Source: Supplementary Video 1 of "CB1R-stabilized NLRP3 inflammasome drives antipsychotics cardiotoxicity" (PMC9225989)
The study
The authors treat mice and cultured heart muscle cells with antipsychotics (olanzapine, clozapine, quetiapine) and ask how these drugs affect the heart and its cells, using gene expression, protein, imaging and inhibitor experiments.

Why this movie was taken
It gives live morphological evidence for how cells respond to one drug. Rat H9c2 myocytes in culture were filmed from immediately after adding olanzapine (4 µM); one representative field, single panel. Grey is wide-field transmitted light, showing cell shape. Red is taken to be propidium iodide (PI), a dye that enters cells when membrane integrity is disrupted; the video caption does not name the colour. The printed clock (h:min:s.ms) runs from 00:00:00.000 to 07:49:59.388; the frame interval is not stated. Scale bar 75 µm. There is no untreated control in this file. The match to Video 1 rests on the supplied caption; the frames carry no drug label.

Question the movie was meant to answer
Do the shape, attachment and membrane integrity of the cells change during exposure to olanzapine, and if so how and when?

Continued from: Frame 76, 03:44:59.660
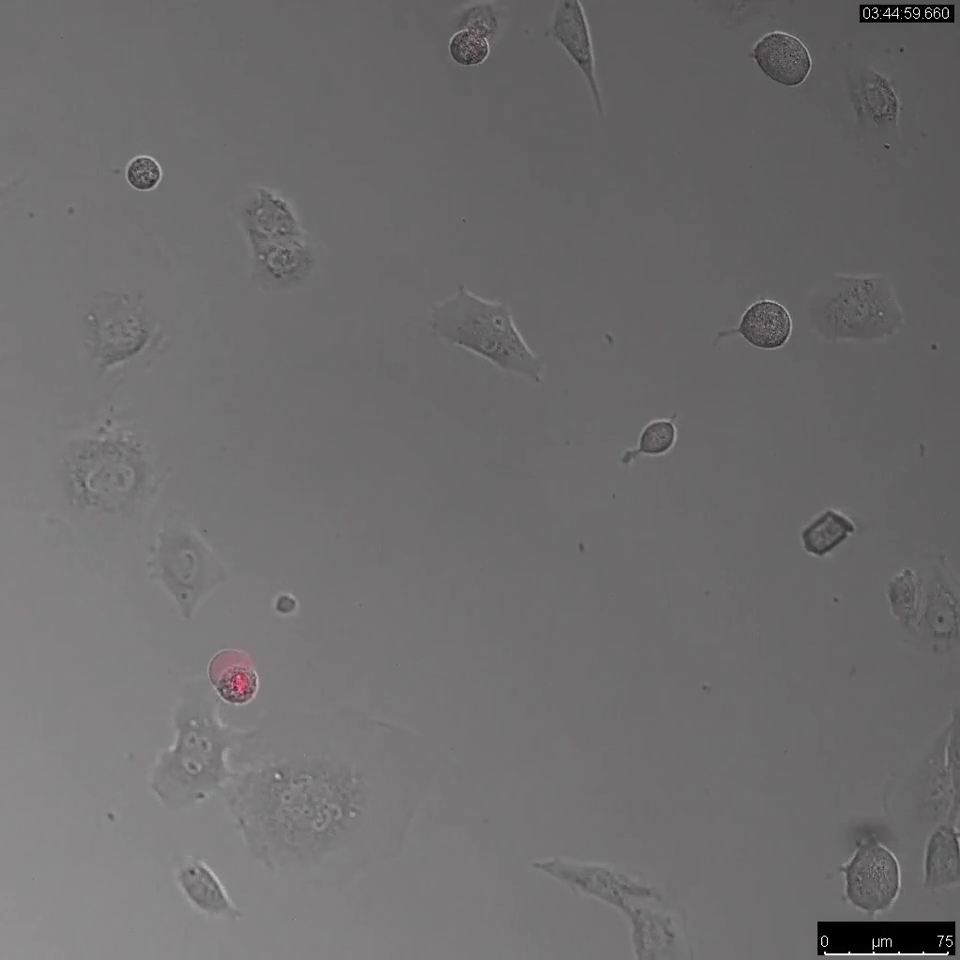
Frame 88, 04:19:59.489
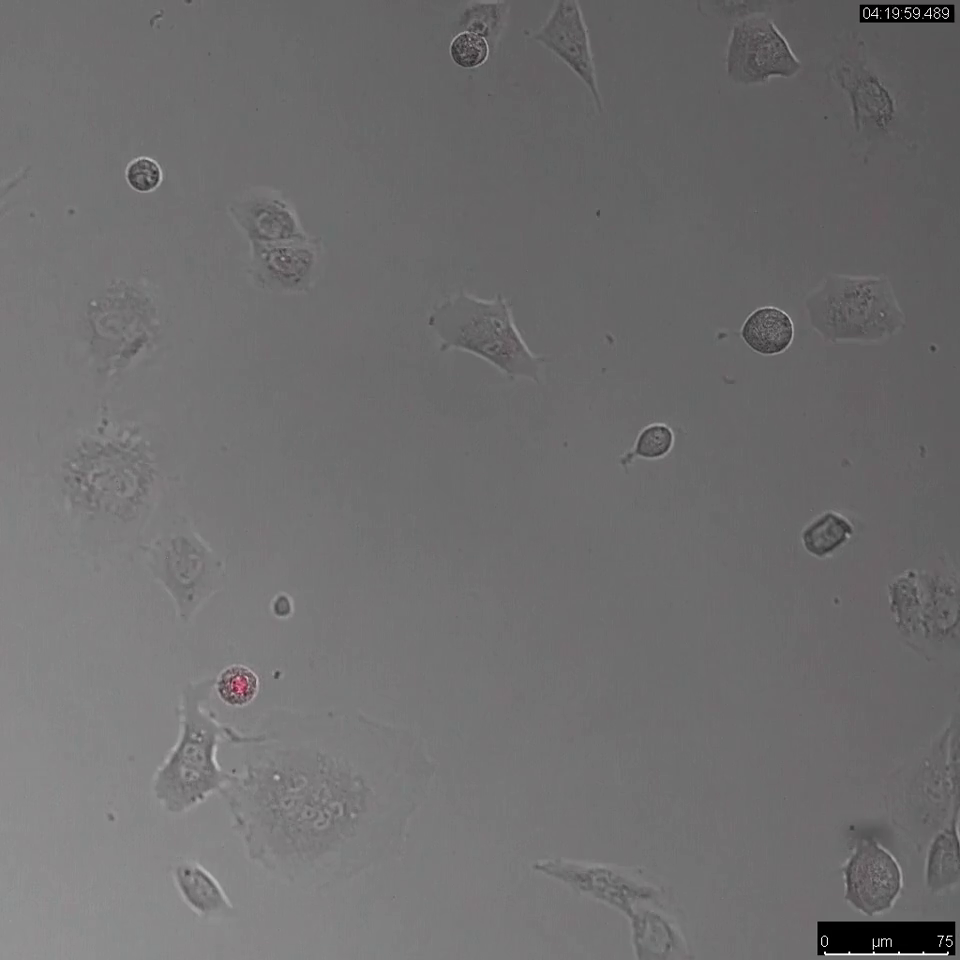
The first PI-positive H9c2 cell loses its swollen bleb, probably because the stretched membrane ruptures. The bleb's sharp outline fades by about 3 h 55 min, its diffuse PI signal thins over the next ten minutes and the bleb is gone by 4 h 15 min, while the dense body stays about 24 µm across. Dye-bound RNA or other leaked contents probably disperse into the medium, while condensed nuclear material keeps the patchy central PI. The bleb could instead have deflated, but its vanishing without enlarging the body favours loss.

The upper-right sphere does the opposite: it becomes angular by 4 h and spreads into a flat polygon about 45 µm wide, PI-negative and undivided. More than three hours of rounding was therefore reversible. The mid-right sphere, however, loses most of its process, leaving probable fragments beside it.

The spread cell next to the dead one draws in its margin, leaving thin strands. The top cell, contracted for about an hour and a half, remains without clear PI.

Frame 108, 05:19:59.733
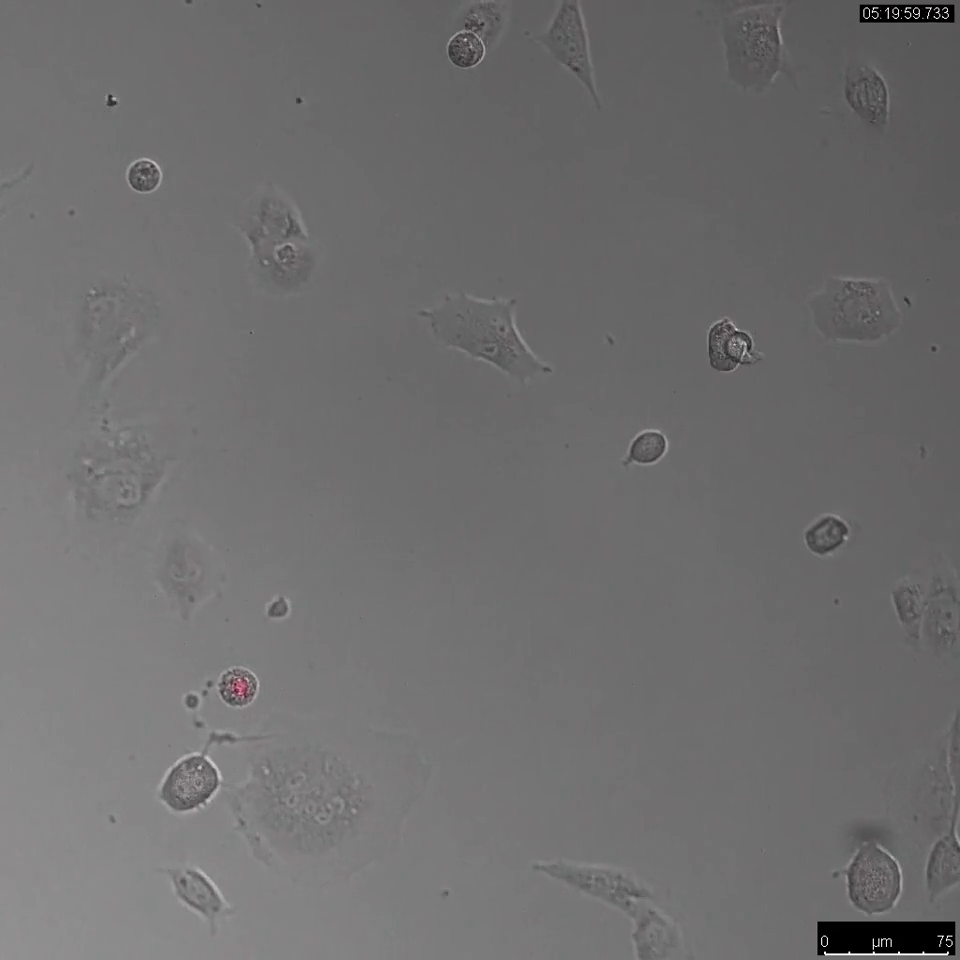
Another long-rounded H9c2 cell now collapses, this time in under ten minutes. The mid-right sphere keeps its shape until about 5 h 10 min, then by 5 h 20 min is a lobed, dense body with a ring-like bleb, still PI-negative. Its cortex probably contracted violently, as in the first cell that died, though apoptosis and regulated necrosis remain indistinguishable. My suggestion that it was re-engaging the substrate did not hold, whereas the respread upper-right cell stays flat and PI-negative, so rounding leads to different fates.

The cell beside the dead one lets go more gradually. It shortens by 4 h 50 min and is a granular ovoid about 30–35 µm across by 5 h, leaving strands and small round bodies, probably torn remnants of its process, although debris from the dead cell is possible.

The top cell still excludes PI some 2.5 hours after contracting, against about one for the first, so contraction does not set a fixed time to membrane failure. The dead cell has hardly changed.

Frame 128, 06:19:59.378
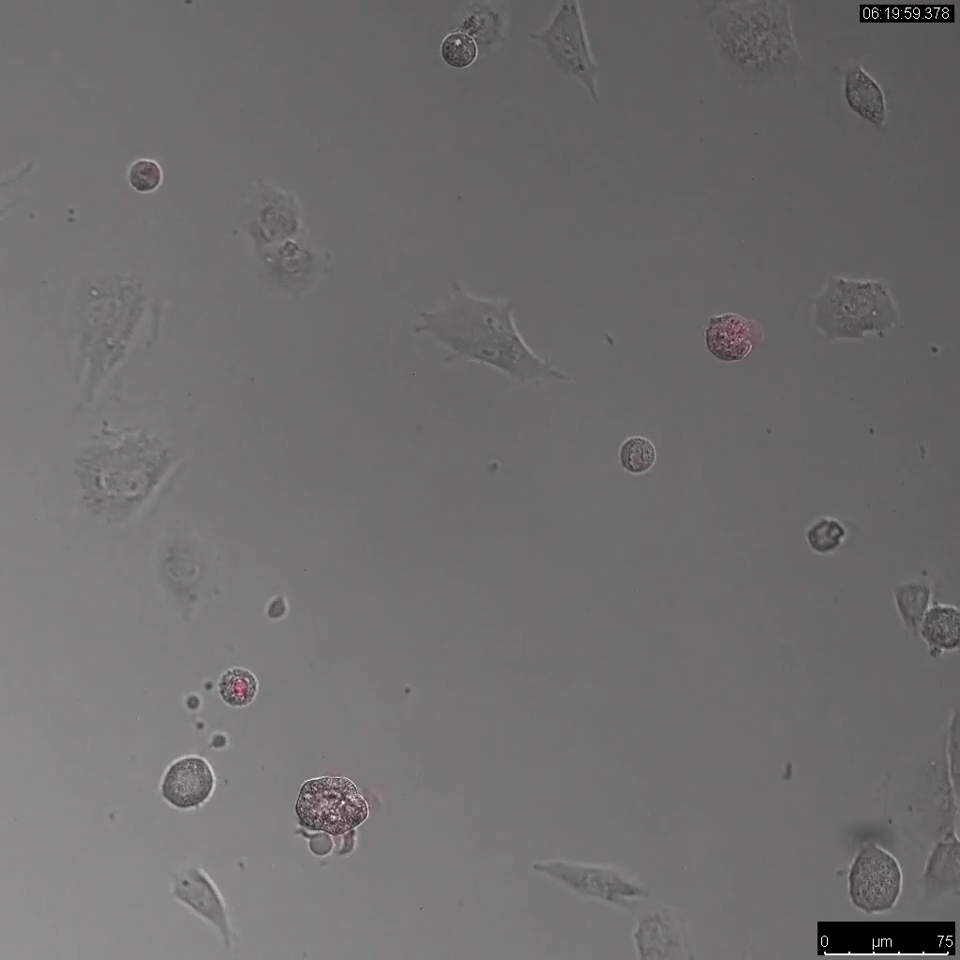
The largest, best-spread H9c2 cell now collapses, so broad attachment gives no lasting protection. It is still flat at about 5 h 30 min, has pulled in amid a ring of shed fragments and blebs by 5 h 35 min, and by 5 h 40 min is a granular body about 45 µm across. Its cortex probably contracts as adhesions fail together. Blebs come and go while weak, diffuse PI appears from roughly 5 h 50 min, suggesting a leak within about a quarter of an hour of collapse.

The mid-right cell rounds up again by about 5 h 25 min, shows PI from about 5 h 50 min and clearly by 6 h 10 min, then sheds or inflates a hazy PI-bearing lobe. Its membrane also fails sooner after collapse than the first cell's did, while the top cell remains without clear PI after some 3.5 hours. Apoptosis with secondary necrosis and regulated necrosis both still fit.

The teardrop cell draws in its tail, bulges at 6 h 05 min and by 6 h 10 min is a sphere with a coarsened interior and weak but lasting PI, a leak within minutes of its bulge. A cell at the right edge collapses and blebs at about 6 h without PI. The upper-left sphere begins to show weak PI. The central and respread upper-right cells stay attached and PI-negative.

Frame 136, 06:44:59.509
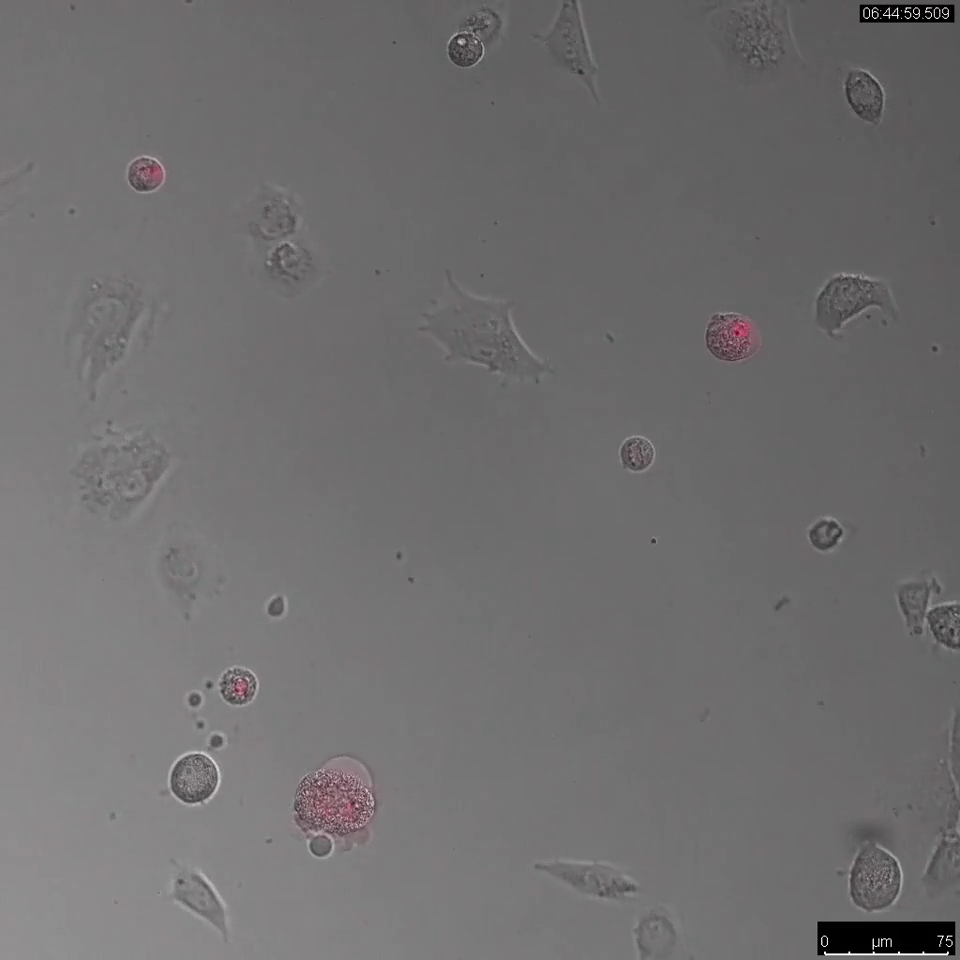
The largest H9c2 cell moves from a slow leak to frank membrane failure. Between about 6 h 25 and 6 h 30 min its PI signal more than doubles and its vacuolated interior becomes finely granular; from 6 h 35 min a pale, organelle-free bleb inflates to some 30 µm across. Water probably follows ions through the damaged membrane and lifts it off the cortex. Swelling after PI entry repeats the first cell's order, fitting secondary or regulated necrosis.

The upper-left sphere now has firm PI signal, building from about 6 h 30 min, roughly three hours after it detached and its second bleb resolved. That bleb's reversal therefore only preceded a later loss of integrity. PI also brightens in the mid-right cell, concentrating at one spot, perhaps the nucleus, while the small former teardrop cell holds its weaker signal.

The spread neighbour of the mid-right cell, flat until now, pulls its lower margin into an arch by about 6 h 40 min, so its adhesion is weakening, though it still excludes PI. The respread upper-right cell keeps its flat shape. The collapsed top cell and the rounded neighbour of the first dead cell also lack clear PI.

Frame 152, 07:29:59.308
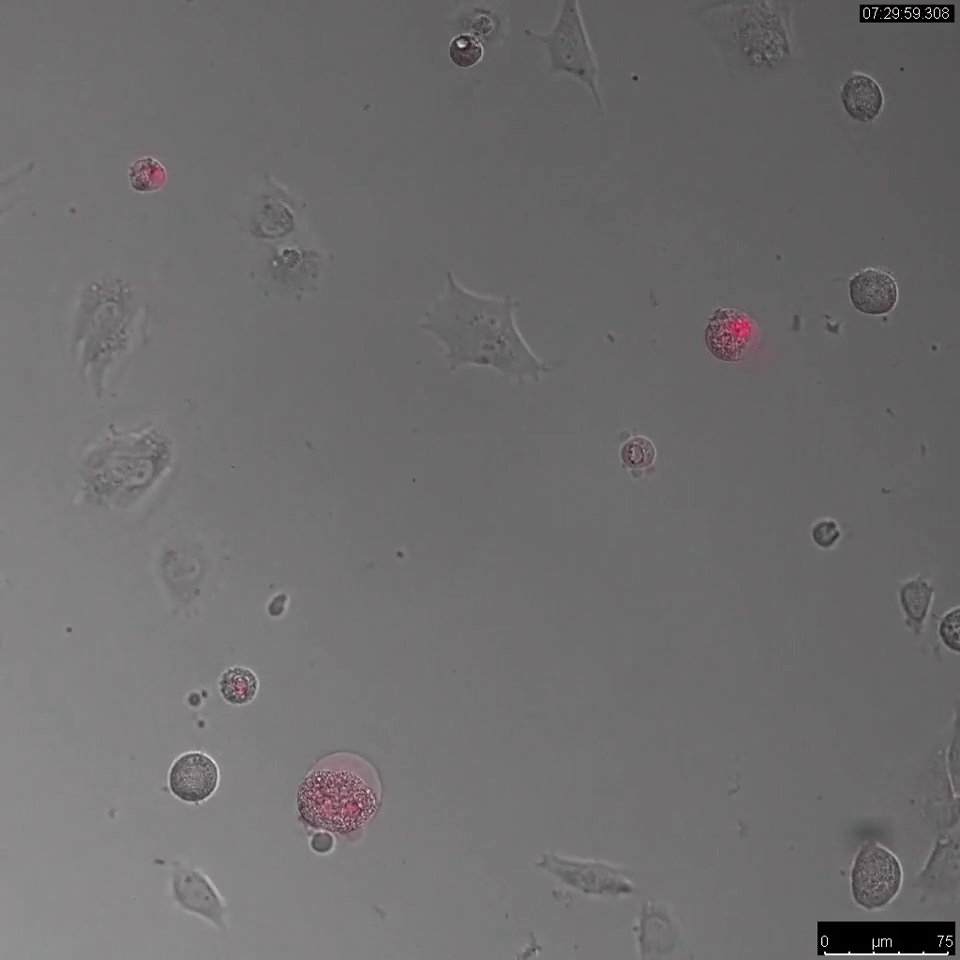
The spread neighbour of the mid-right H9c2 cell gives up its substrate contacts and rounds after about seven hours flat, so long, stable spreading does not guarantee lasting attachment. Its arched margin contracts by about 7 h, and between roughly 7 h 05 and 7 h 15 min it tears free, leaving probable membrane remnants where it was attached. By 7 h 30 min it is a granular, PI-negative sphere about 30 µm across. Actomyosin tension probably exceeds weakening contacts. The tapered cell near the upper-right edge also rounds without PI, so detachment still precedes detectable leakage. The upper-right cell that respread near 4 h stays flat and PI-negative, so its recovery has lasted more than three hours.

In the largest cell, the pale bleb widens from about 30 to nearly 50 µm as a smooth dome, while granular cytoplasm stays behind. This supports osmotic swelling under a leaky but continuous membrane. PI haze extends beyond the mid-right cell, perhaps from escaping nucleic acid. The small former teardrop cell below it grows knobs from about 7 h 05 min and keeps a weak PI signal, so its membrane is probably only partly permeable or its stainable nucleic acid is scarce.

The central cell remains spread and PI-negative.

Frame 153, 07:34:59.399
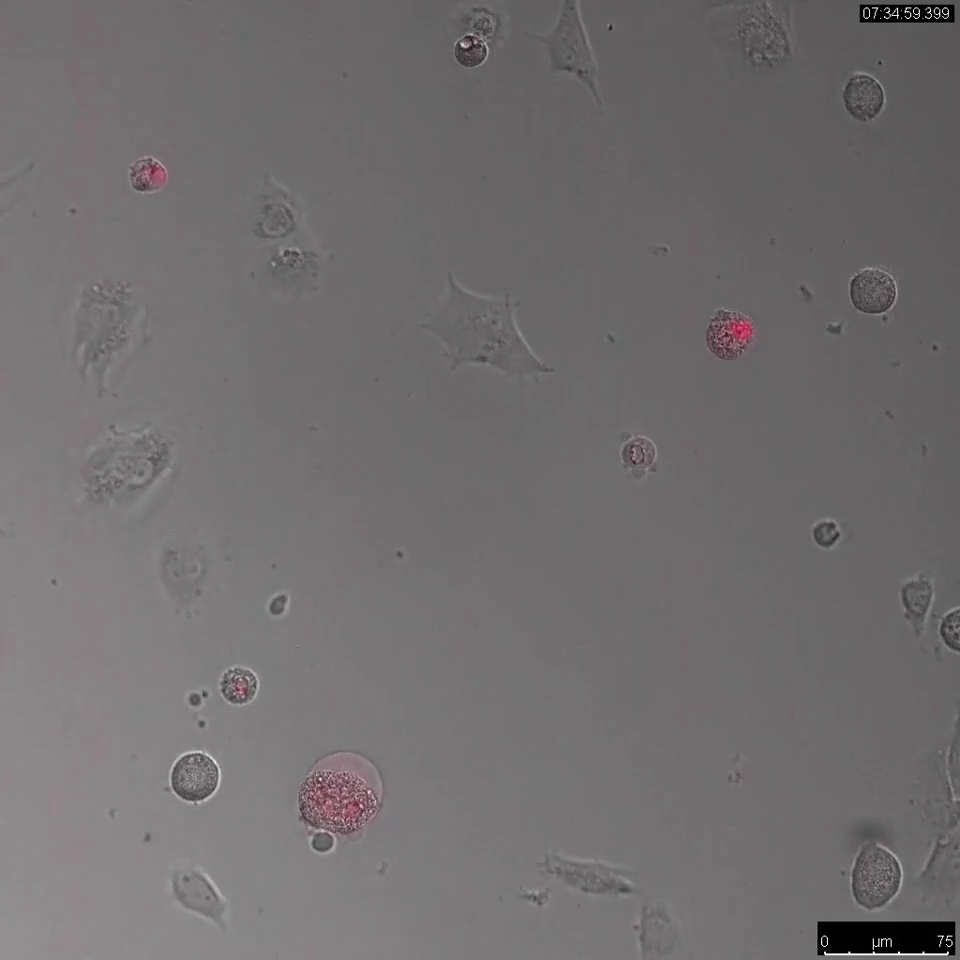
The mid-right H9c2 cell appears to lose its leaky outer lobe, probably by rupture or detachment. The pale, PI-bearing rim beside its granular body, and the haze beyond it, are gone within five minutes, while the body stays about 30 µm across and keeps its intense PI spot. Dye-bound RNA or other soluble contents probably disperse into the medium, whereas DNA held in a condensed nucleus would retain PI. This resembles the end of the first dead cell's bleb, although deflation remains possible.

The largest cell's dome keeps its smooth outline and width of nearly 50 µm, so its swelling has slowed or paused without visible rupture. PI remains in the granular body and faintly in the dome.

The two recently rounded upper-right cells and the rounded neighbour of the first dead cell still exclude PI. The central cell remains spread, so the culture's response is still uneven more than seven and a half hours in.

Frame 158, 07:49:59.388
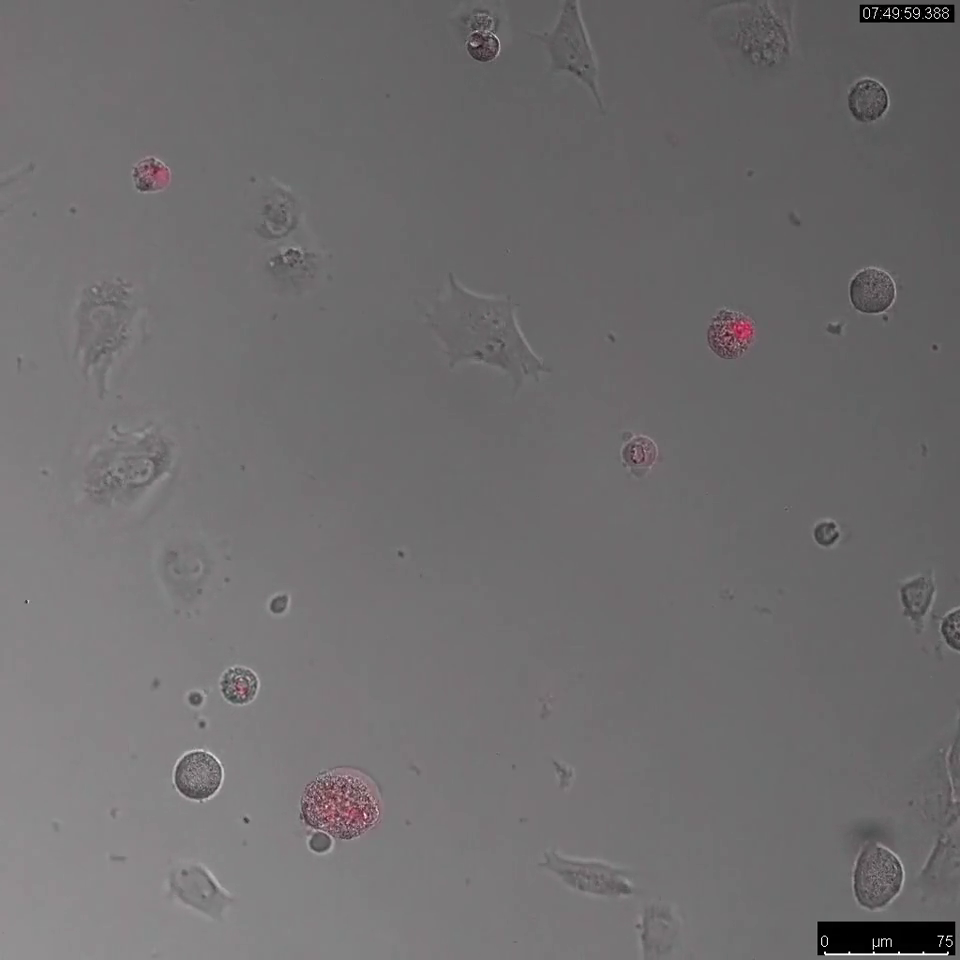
The largest H9c2 cell's swollen dome holds for ten more minutes, then partly deflates within the last five, so its expansion did not continue to complete disintegration. The dome shrinks to a thin crescent and the whole outline from about 50 to 45 µm, yet its edge stays smooth and granular cytoplasm fills more of the envelope. A local tear probably let fluid escape and the membrane settle back, although slower leakage or cytoplasm moving into the dome could contribute. PI persists, so barrier function has not returned.

The small former teardrop cell's PI strengthens, so its leak is progressing. The top cell gains a faint PI signal in the last two time points, about five hours after it contracted, too weak to call firm. The upper-left and mid-right cells retain strong PI, while the first dead cell's has dimmed to about a third of its peak, through DNA loss or dye bleaching. The neighbour of the first dead cell and the two recently rounded cells at upper right still exclude PI. The respread upper-right cell and the central cell stay spread.

Across the movie, cells with clear PI signal lost shape or attachment first, by minutes to several hours, and some rounding reversed, in one cell lastingly. Without an untreated control, neither the deaths nor their timing can be attributed to olanzapine, and PI cannot identify the death pathway.

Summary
H9c2 cells stay spread by balancing integrin adhesion against actomyosin tension; an intact membrane excludes PI. At time zero most cells were attached and all were PI-negative. By 1 h three were spheres. The lower-left cell collapsed and blebbed between 1 h 40 and 1 h 45 min, then became PI-positive near 2 h 45 min. Its bleb swelled until about 3 h 50 min and was gone by 4 h 15 min. The upper-left cell detached near 3 h 20 min and was clearly PI-positive by 6 h 30 min. The mid-right cell, round since 40 min, blebbed between 5 h 10 and 5 h 20 min and leaked from 5 h 50 min. The largest cell collapsed around 5 h 35 min, leaked weakly by 5 h 50 min and strongly by 6 h 30 min. The small teardrop cell rounded, bulged at 6 h 05 min and took up weak PI by 6 h 10 min. The last frame shows these five PI-positive cells, a trace in the top cell, several PI-negative spheres and spread survivors.

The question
Partly answered. Shape, attachment and membrane integrity all changed. Rounding began within the first 10 to 25 minutes without PI; the first PI came near 2 h 45 min, and four more cells leaked between 5 h 50 and 6 h 30 min. In all five, detachment, rounding or collapse visibly came first. The central cell stayed spread and PI-negative, and the upper-right cell respread.

The movie cannot show that olanzapine caused this, because it has no untreated control, few cells and one field. The paper's companion movie, of clozapine, also shows rounding and later PI entry but is another drug treatment, not a control. PI's identity is assumed, and PI entry cannot separate secondary necrosis after apoptosis from regulated necrosis.

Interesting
Rounding was reversible. The upper-right cell rounded for about three and a half hours, then respread near 4 h and remained flat to the end. Adhesion loss may therefore precede commitment to death. I am fairly sure of the reversal, not its cause; drug washout at different times, with adhesion and caspase reporters and vehicle controls, would test it.

The delay from collapse to PI entry varied: about 15 minutes for weak PI in the largest cell, 35 minutes at mid-right, an hour in the first, three hours at upper left, and some five hours with only a trace in the top cell. Cells may differ in death pathway or membrane repair. The variation is clear, the explanation speculative; annexin V, caspase and MLKL reporters with selective inhibitors could separate these.

Two PI-positive cells inflated large organelle-free blebs that later vanished or shrank, probably through osmotic swelling followed by rupture or leakage. I am moderately confident; varying osmolarity, adding osmoprotectants and imaging membrane and cortical actin together would test this.

